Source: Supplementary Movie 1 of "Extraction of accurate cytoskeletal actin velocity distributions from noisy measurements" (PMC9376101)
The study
The authors track single fluorescent spots on actin filaments in living cultured cells, and use statistical fitting that accounts for localization error to work out how the filaments move in different parts of the cell.

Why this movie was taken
It is an example of the raw recordings used for tracking. It shows a live human foreskin fibroblast (HFF) on a coverslip coated with an RGD-presenting protein, with no drug treatment described. A low dose of SiR-actin, a far-red dye that becomes much brighter when bound to filamentous actin, labels filaments sparsely; it is shown in grey. Imaging is by TIRF, so only the bottom of the cell (less than about 200 nm deep) is lit. Left: the whole cell, scale bar 10 µm. Right: the two red-boxed regions magnified 6x, scale bar 1 µm; which inset matches which box is not stated, but they probably follow the same top-to-bottom order. One 300 ms exposure every 2 s, 60 frames; the printed clock runs from 0 to 118 s.

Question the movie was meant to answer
How do labelled actin spots behave over two minutes in different parts of the cell?

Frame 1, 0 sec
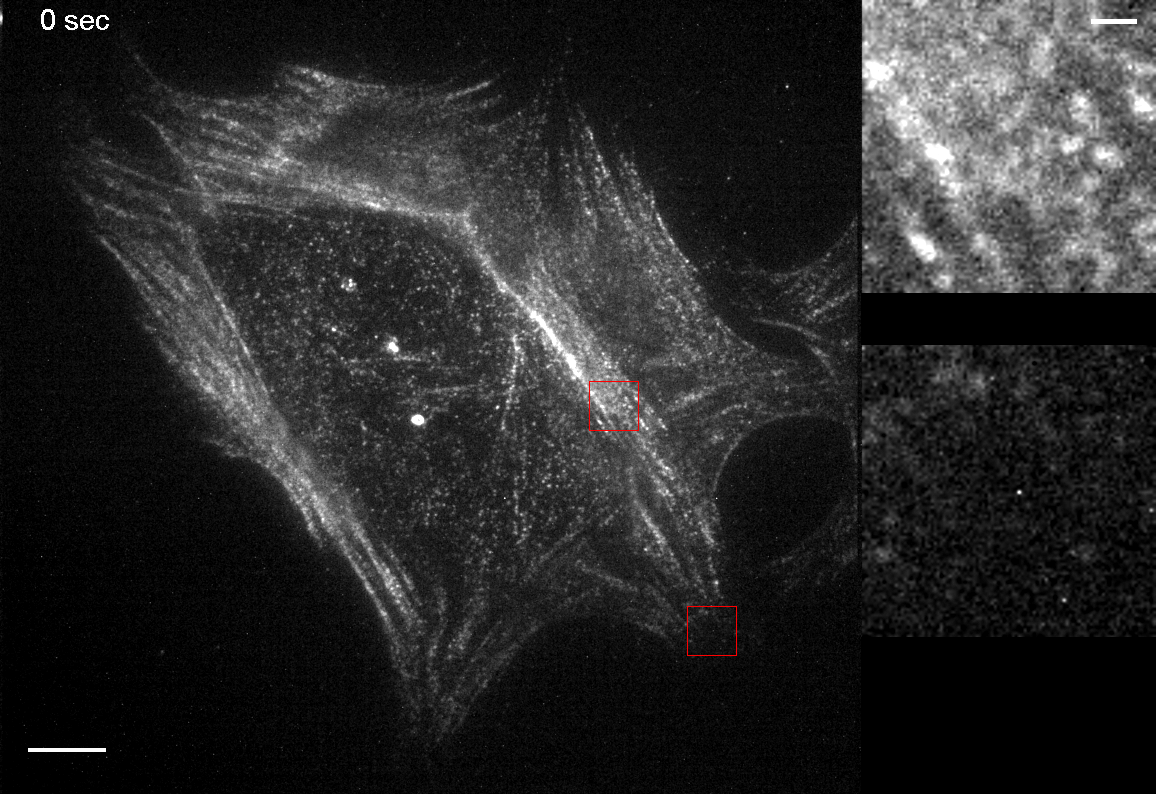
This human fibroblast grips the RGD-coated glass through integrins, which bind the coating and connect to actin at focal adhesions. In fibroblasts generally, actin filaments assemble at the cell edge and adhesions, myosin II slides and contracts them, and filaments bundle into stress fibres that pull on the adhesions while being continually rebuilt. Sparse SiR-actin turns this network into separate spots, each reporting one or a few labelled filaments. Following the spots over two minutes asks whether filaments move at different speeds in bundles, at the edge and in the thin network between.

The cell is already well spread and probably under tension: its margins curve inward between pointed corners, and thick stress fibres run along one flank and diagonally across the body. Within these bundles the spots line up in rows, as in the brighter inset, which probably comes from the bundle box. The central area holds mostly scattered spots and a few thin fibres, so its basal actin is sparser. The dimmer inset, probably the corner tip, has little labelled actin; its pinpoint dots may be camera noise. A few very bright central bodies could be dye aggregates or dense actin. A neighbouring cell appears to touch or overlap one side. A single frame cannot yet show motion.

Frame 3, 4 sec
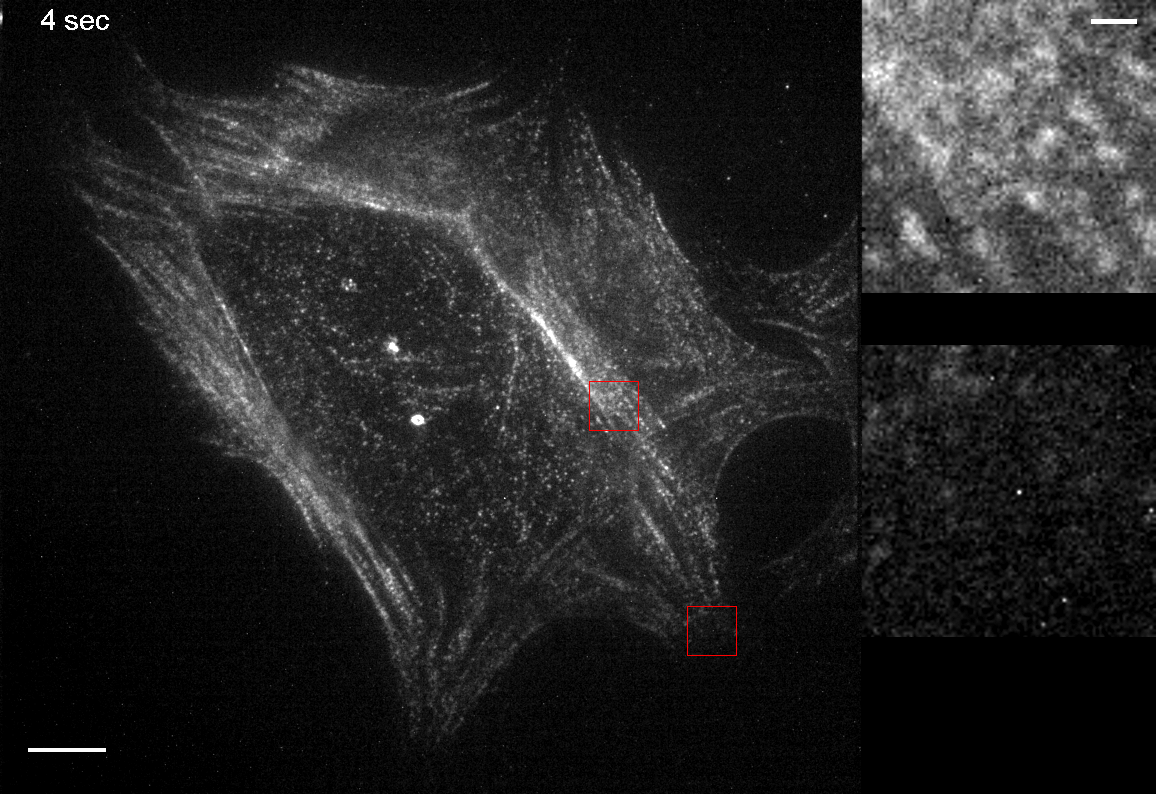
The fibroblast's actin framework holds still over these four seconds: the curved margins, the flank and diagonal stress fibres and the corners keep their places, as expected if contraction is balanced by the adhesions. In other adherent cells, basal actin usually moves at nanometres to tens of nanometres per second, so a filament would shift at most about 0.1-0.2 µm here, near or below what the eye can judge.

Individual spots change more than the bundle that carries them. In the brighter inset, several stay close to where they began, probably marking filaments held in the bundle. A strong spot on a side row fades by 2 s, and a spot regains strength at 4 s about 0.3 µm along the same row, away from the corner tip. It could be one filament sliding unusually fast or a second filament taking over.

Signal falls by roughly a tenth in every part of the cell, so photobleaching, rather than local disassembly, probably explains the overall dimming. The two pinpoints in the dim inset stay exactly fixed, supporting camera noise rather than actin, but blurred patches on its side facing the cell body are probably sparse labelled actin.

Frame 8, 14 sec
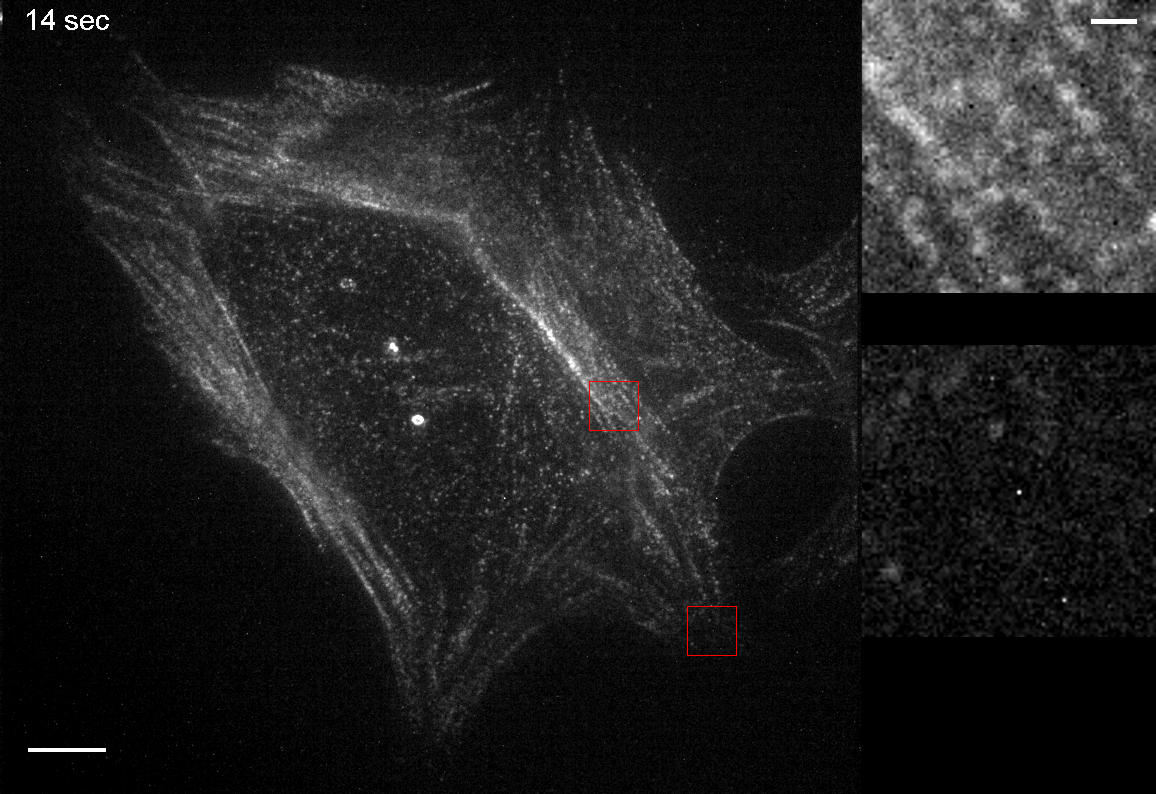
The fibroblast's marginal actin creeps inward while its bundles and outline keep their places. Taken together, spots in the outer cell shift toward the centre at about 4-5 nm/s through 14 s, too slowly to see in any single spot, and those near the middle barely move. Opposite sides move in opposite directions, so this is not stage drift. In other cells myosin II pulls actin inward while assembly at the edge and adhesions replaces it, which probably happens here too.

In the brighter inset one spot goes faster, or seems to: its signal steps about 0.35 µm along the row from 4 to 8 s, away from the corner tip and in line with its shift since the start, then weakens at 10 s and is a faint streak by 12 s. A jump between neighbouring filaments could look the same. On a neighbouring row, separate spots give way to a streak by 12-14 s, probably several labelled filaments overlapping.

The cell has lost about a quarter of its signal, in flank, bundle and centre alike, as expected for bleaching. In the dim inset a patch near one edge recurs from 8 to 14 s, and others stay on the side facing the cell body; both are probably sparse actin.

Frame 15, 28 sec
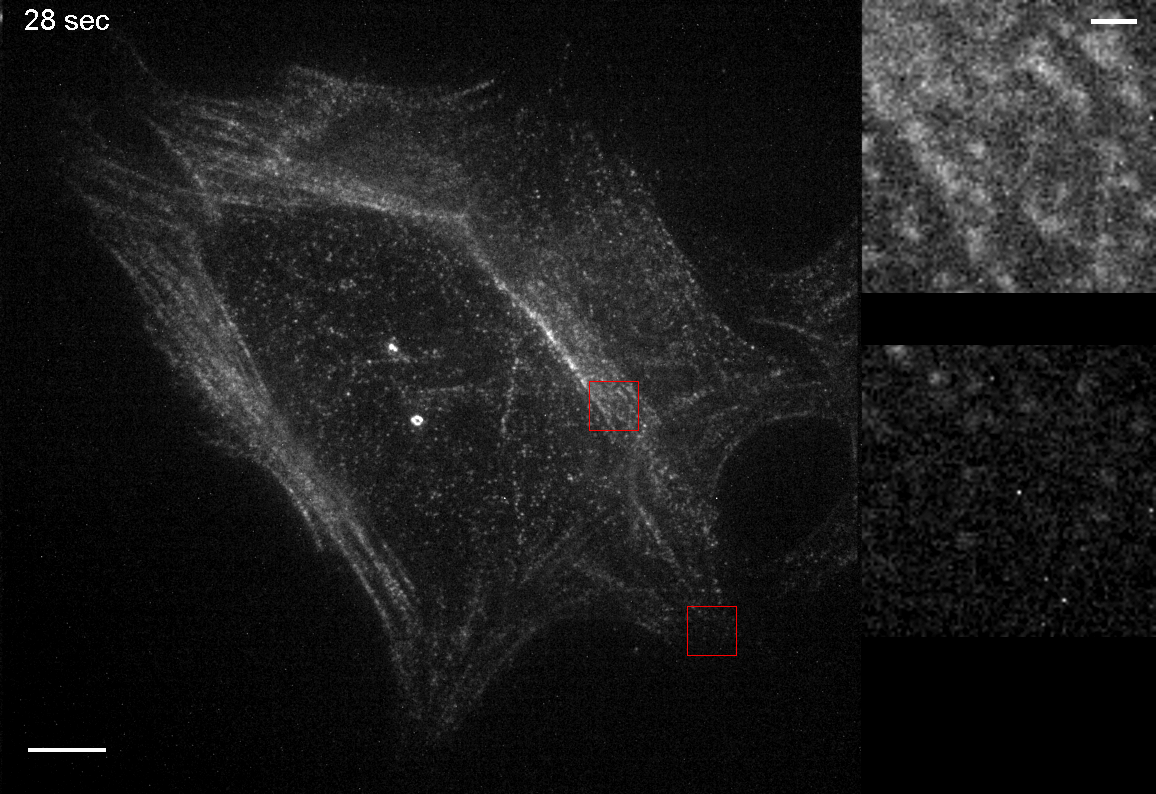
The fibroblast's stress fibres outlast the signals on individual filaments, and their framework stays put while actin keeps creeping inward, at about 6 nm/s near the margins and hardly at all at the centre. In the brighter inset, the main oblique row breaks into scattered patches and then reads as a nearly continuous streak again at 28 s, along much the same line. A pair of strong spots stands out at 24 s; one stays in place to 26 s and has faded by 28 s. Such brief signals favour dye loss or bleaching on filaments held in the bundle, and a few seconds are too short to show a creep of nanometres per second.

Fading is shared by the whole cell but is not quite even. Since 14 s, both the flank and the upper margin have lost roughly a sixth of their remaining signal, with the upper margin opposite the flank now down to about 60% of its start and the flank and centre to about two thirds. Bleaching probably does most of this; local turnover or lifting out of the TIRF layer could add the difference.

In the dim inset, patches keep recurring on the side facing the cell body, strengthening the case for sparse actin at the corner tip. The patch near its edge lasts to about 20 s and is gone by 28 s.

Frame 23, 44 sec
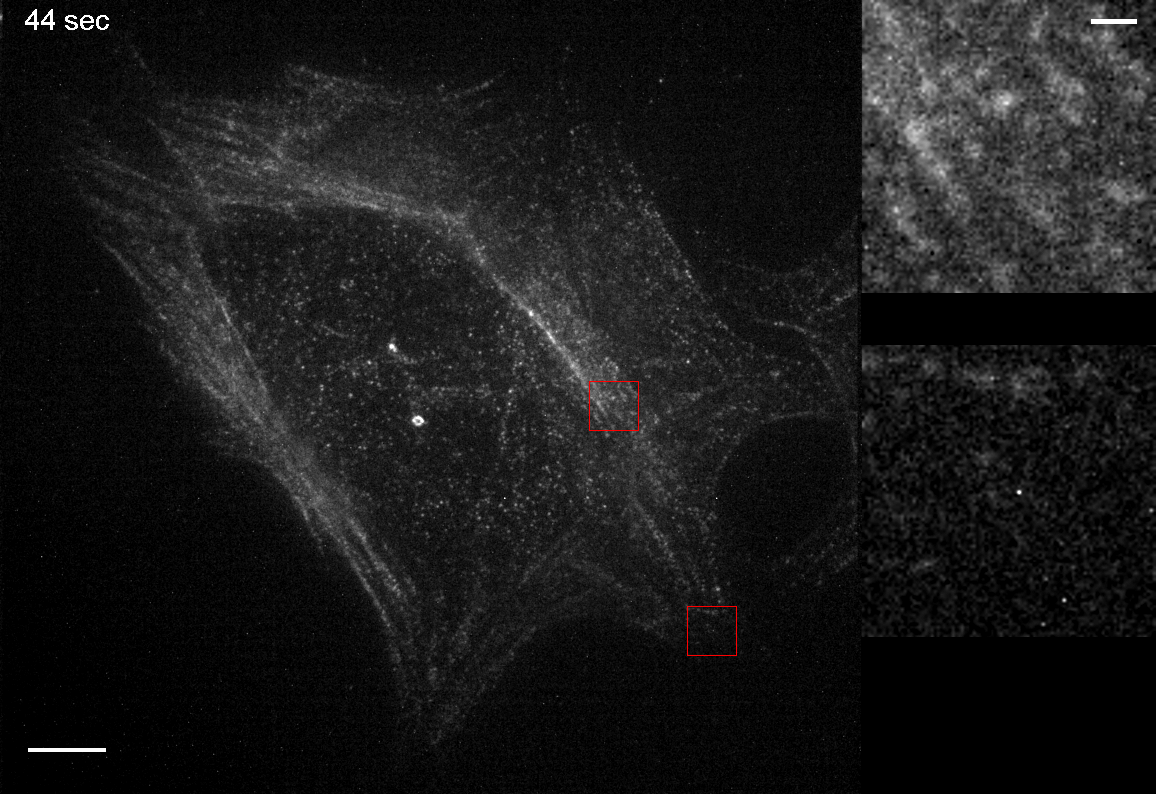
The fibroblast's corner tip now shows actin moving inward. Blurred spots strengthen there from 36 s, and one in the row facing the cell body shifts about 0.3 µm toward the body between 36 and 44 s, at a few tens of nanometres per second. In other cells actin flows back at 20-50 nm/s over thin adhesions and 10-20 nm/s over mature ones (PMC10733299), so this speed fits retrograde flow, though a neighbouring spot could exaggerate it. Spots farther toward the tip at 38-42 s have weakened by 44 s. Patches about 1 µm apart at 38 and 42 s are too far separated for flow, so they are probably different filaments.

The stress-fibre layout holds while the filaments reporting on it change. In the brighter inset, the main row breaks into spots by 34 s and is streak-like again by 42-44 s, mostly along its upper part. A strong spot beside it at 42 s is nearly unmoved at 44 s, so filaments in the bundle move more slowly than those at the tip.

The central beaded fibre and the diagonal bundle are fainter, but the bundle keeps its sharp bend, with a short spur pointing outward from it. In other cells such junctions link a contractile arc to a fibre anchored at an adhesion (PMC4714978), so the spur may hold the bend out.

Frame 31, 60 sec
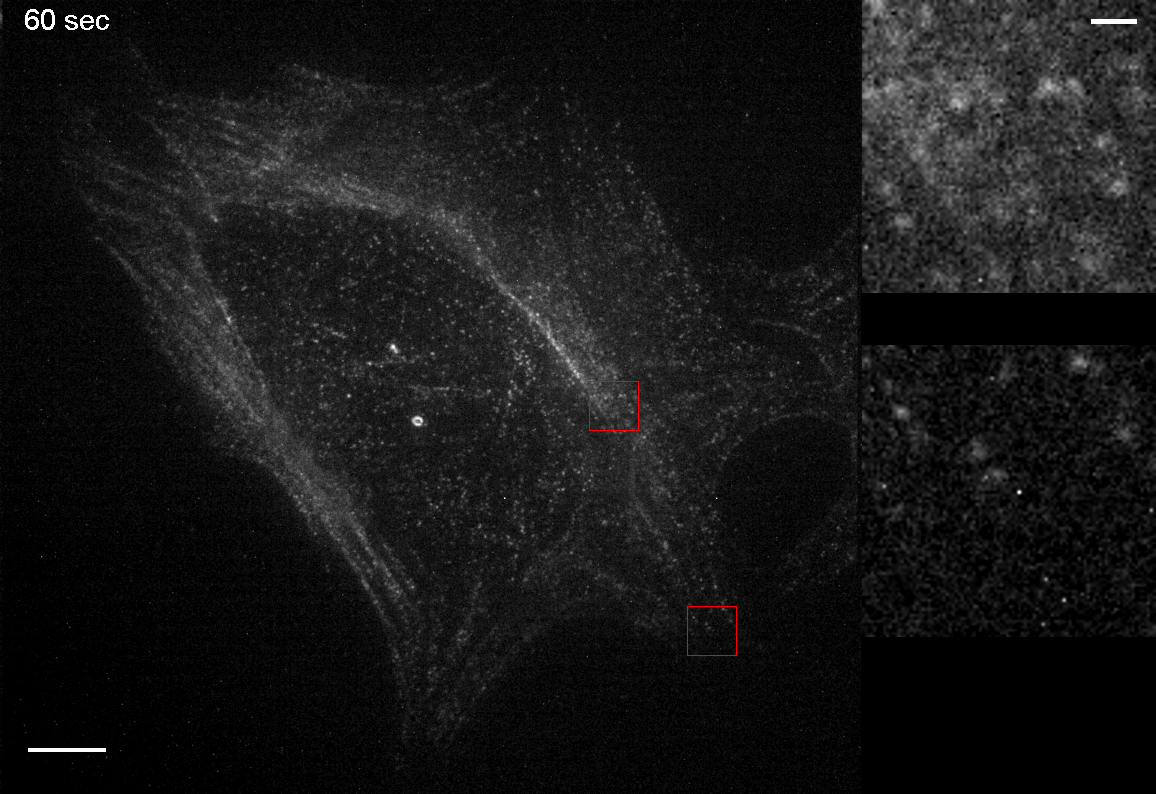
The fibroblast's diagonal bundle begins to lose its sharp bend. The outward spur at the bend is still traceable near 46-48 s, then fades, and by 56-60 s the corner has become a broad, softer band. If the spur was holding a tense bundle out to the side, its release would let the bend round off; fading label or lift from the TIRF layer could also blur it.

At the corner tip, actin keeps flowing inward. The row spot seen moving at 44 s travels about 0.4 µm farther toward the cell body by 60 s, near 25 nm/s. By 58 s distinct spots also stand farther toward the tip, and several keep position to 60 s within about 0.1 µm. They appear in place rather than travelling out from the row, so they are newly lit filaments: dye binding, fresh assembly or settling into the TIRF layer could supply them. The tip does not visibly advance.

In the bundle inset a strong spot beside the row at 46-48 s is nearly gone by 50 s, and the streak gives way to scattered spots by 60 s. The whole cell has now lost about half its signal, so fewer filaments carry label and single spots stand apart more clearly.

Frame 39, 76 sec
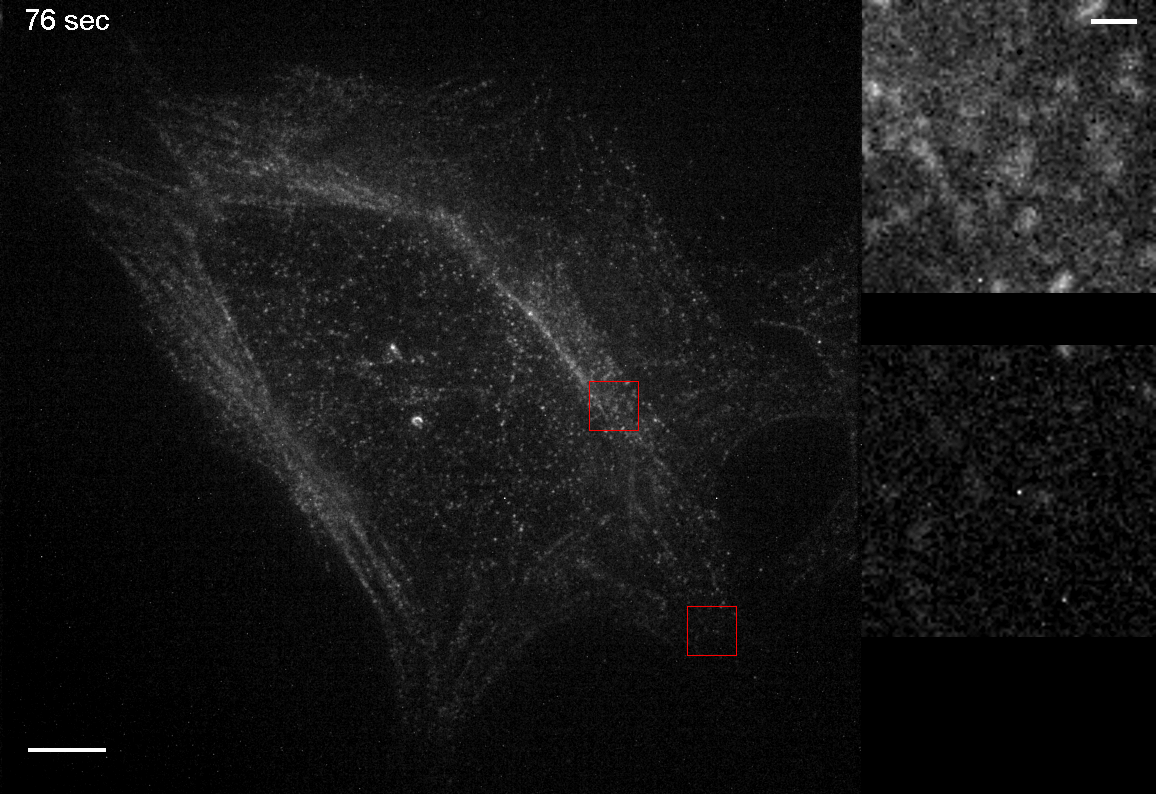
The fibroblast's diagonal bundle settles into a rounded arch. Its corner, already softer at 60 s, now bends smoothly, and the brightest part of the bend lies roughly a micrometre nearer the cell centre than at the start. Averages over several seconds show this, so it is not one blurred frame. Local loss of an outward pull is a possible cause; force was not imaged, and the rest of the bundle keeps its course.

The corner tip loses nearly all of its actin spots: they weaken by 66 s and are almost gone by 70 s, while the cell's outline holds. Before fading, two move toward the cell body: one shifts about 0.2 µm from 60 to 66 s and another, still moving from before 60 s, about 0.14 µm, or 20-40 nm/s. A third is nearly still. The faint signal about 0.4 µm farther in at 68 s may be another filament. Short lifetimes fit dye loss, bleaching or exit from the illuminated layer.

The bundle inset has stronger spots at 66-70 s and patchier signal at 74-76 s. One of a close pair stays within about 0.05 µm from 60 to 68 s and its partner creeps about 0.1 µm, so bundle filaments move slowly, if at all, over these seconds.

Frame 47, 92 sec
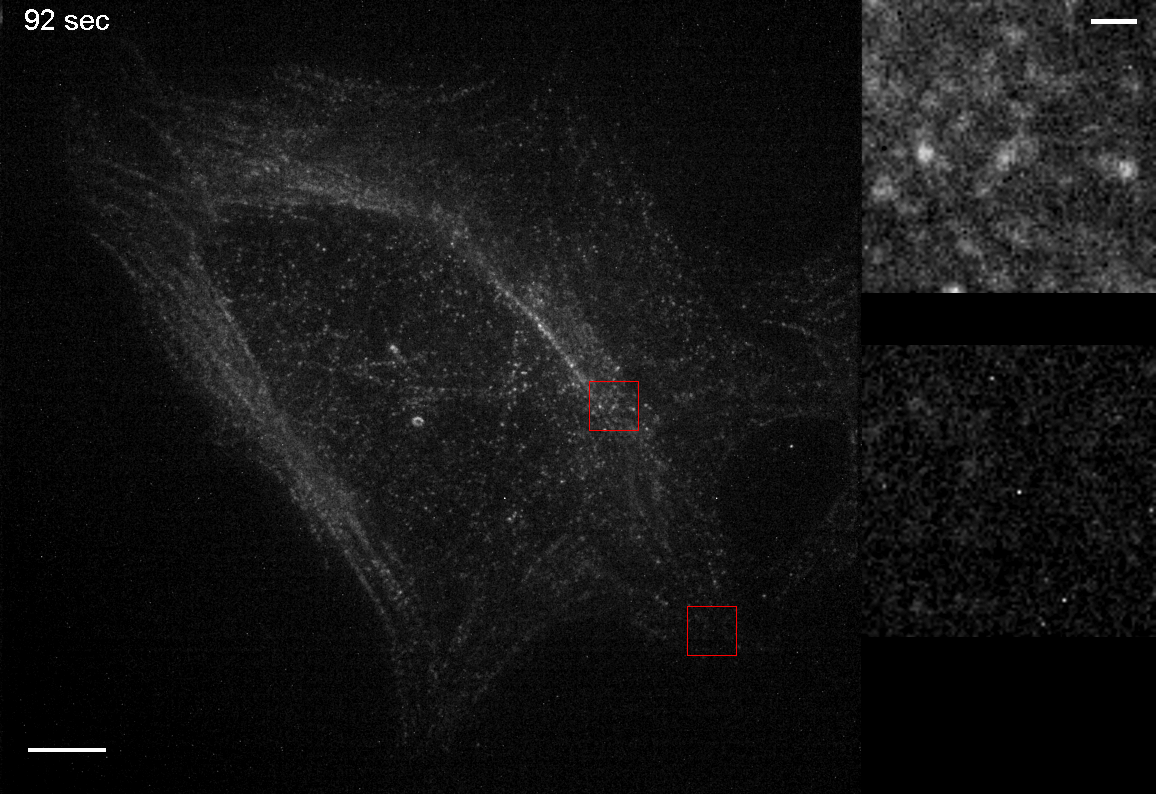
The fibroblast's actin goes on creeping toward the cell centre, at about 4-5 nm/s around its margins, as new labelled spots stand out in the bundle. The bundle's oblique streak, traceable at 78 s, is largely lost by 82-84 s. At 90 s two strong spots stand on opposite sides of the region, one of them already present at 88 s, and neither visibly moves by 92 s. They probably mark filaments that have just gained dye or entered the TIRF layer; a creep of nanometres per second would not show in so few frames.

Between them, a short streak about 1 µm long keeps nearly the same place from 84 to 92 s and lies across the bundle's axis. It may be a filament crossing the bundle, or neighbouring spots that happen to line up.

A strong spot on the neighbouring cell's curved fibre switches on by 76 s, stays put to 90 s and is gone at 92 s while the fibre remains. Loss within one frame suggests one or very few dye molecules, not fibre disassembly.

The corner tip holds few spots, but they still move inward: one shifts about 0.2 µm from 80 to 92 s and another about 0.1 µm from 84 s, near 15 nm/s. The rounded arch, the other stress fibres and the margins hold.

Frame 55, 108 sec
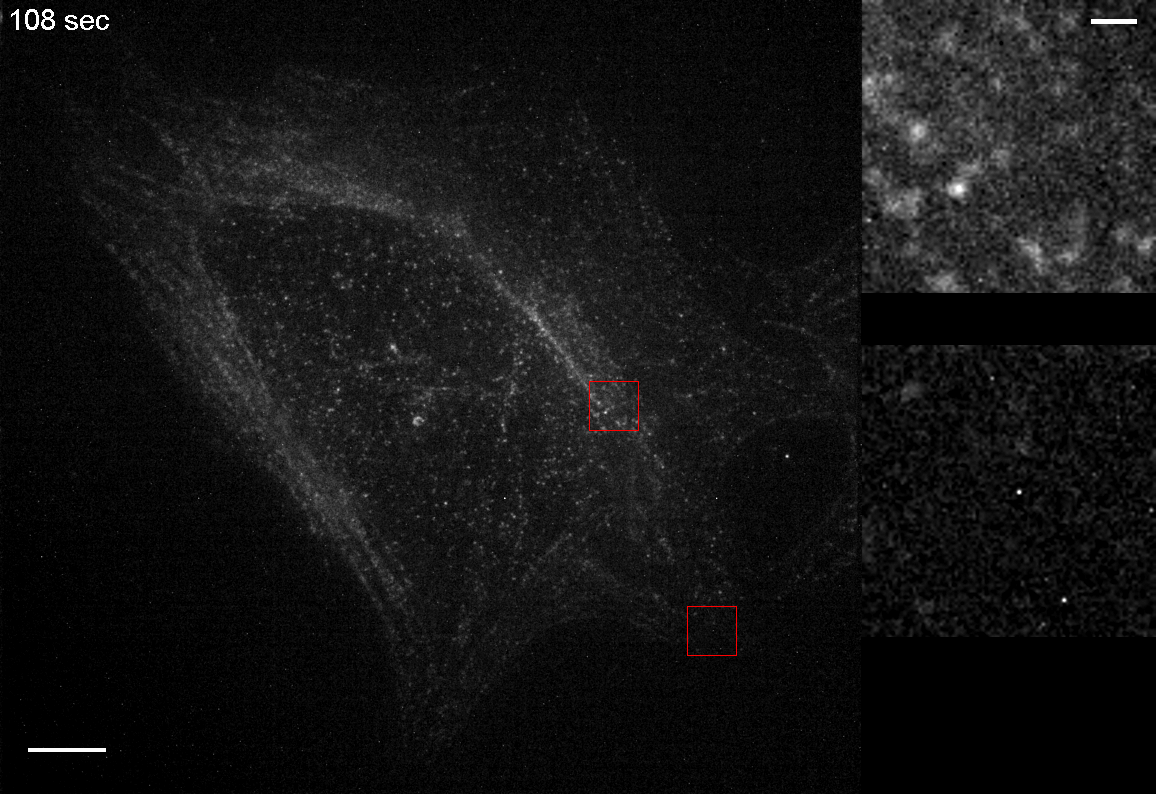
The fibroblast's bundle carries some filaments along while others stay nearly held. One of the two strong spots at 92 s shifts about 0.5 µm by 108 s, roughly along the bundle axis and away from the corner tip, the direction in which spots in this region drift as a group. Its average of about 30 nm/s is faster than the group's 10 nm/s or so. This would suit myosin-driven sliding, although about half of the shift falls between 96 and 98 s, when the spot dims and spreads, so a second filament could have replaced it. The central ring-like body stays put, which argues against whole-cell drift.

A second spot brightens sharply between 100 and 102 s where a fainter spot stood at 98 s, then moves only about 0.1 µm by 108 s. Dye probably bound to a filament already anchored there. From 106 s it sits at the end of a streak again crossing the bundle, close to the earlier one, favouring a real crossing filament.

At the corner tip, the faint spot on the side facing the cell body keeps moving that way, about 0.3 µm from 92 to 108 s, or 15-20 nm/s. It flickers, but its positions follow one line, supporting inward flow there. The main stress fibres and margins still hold.

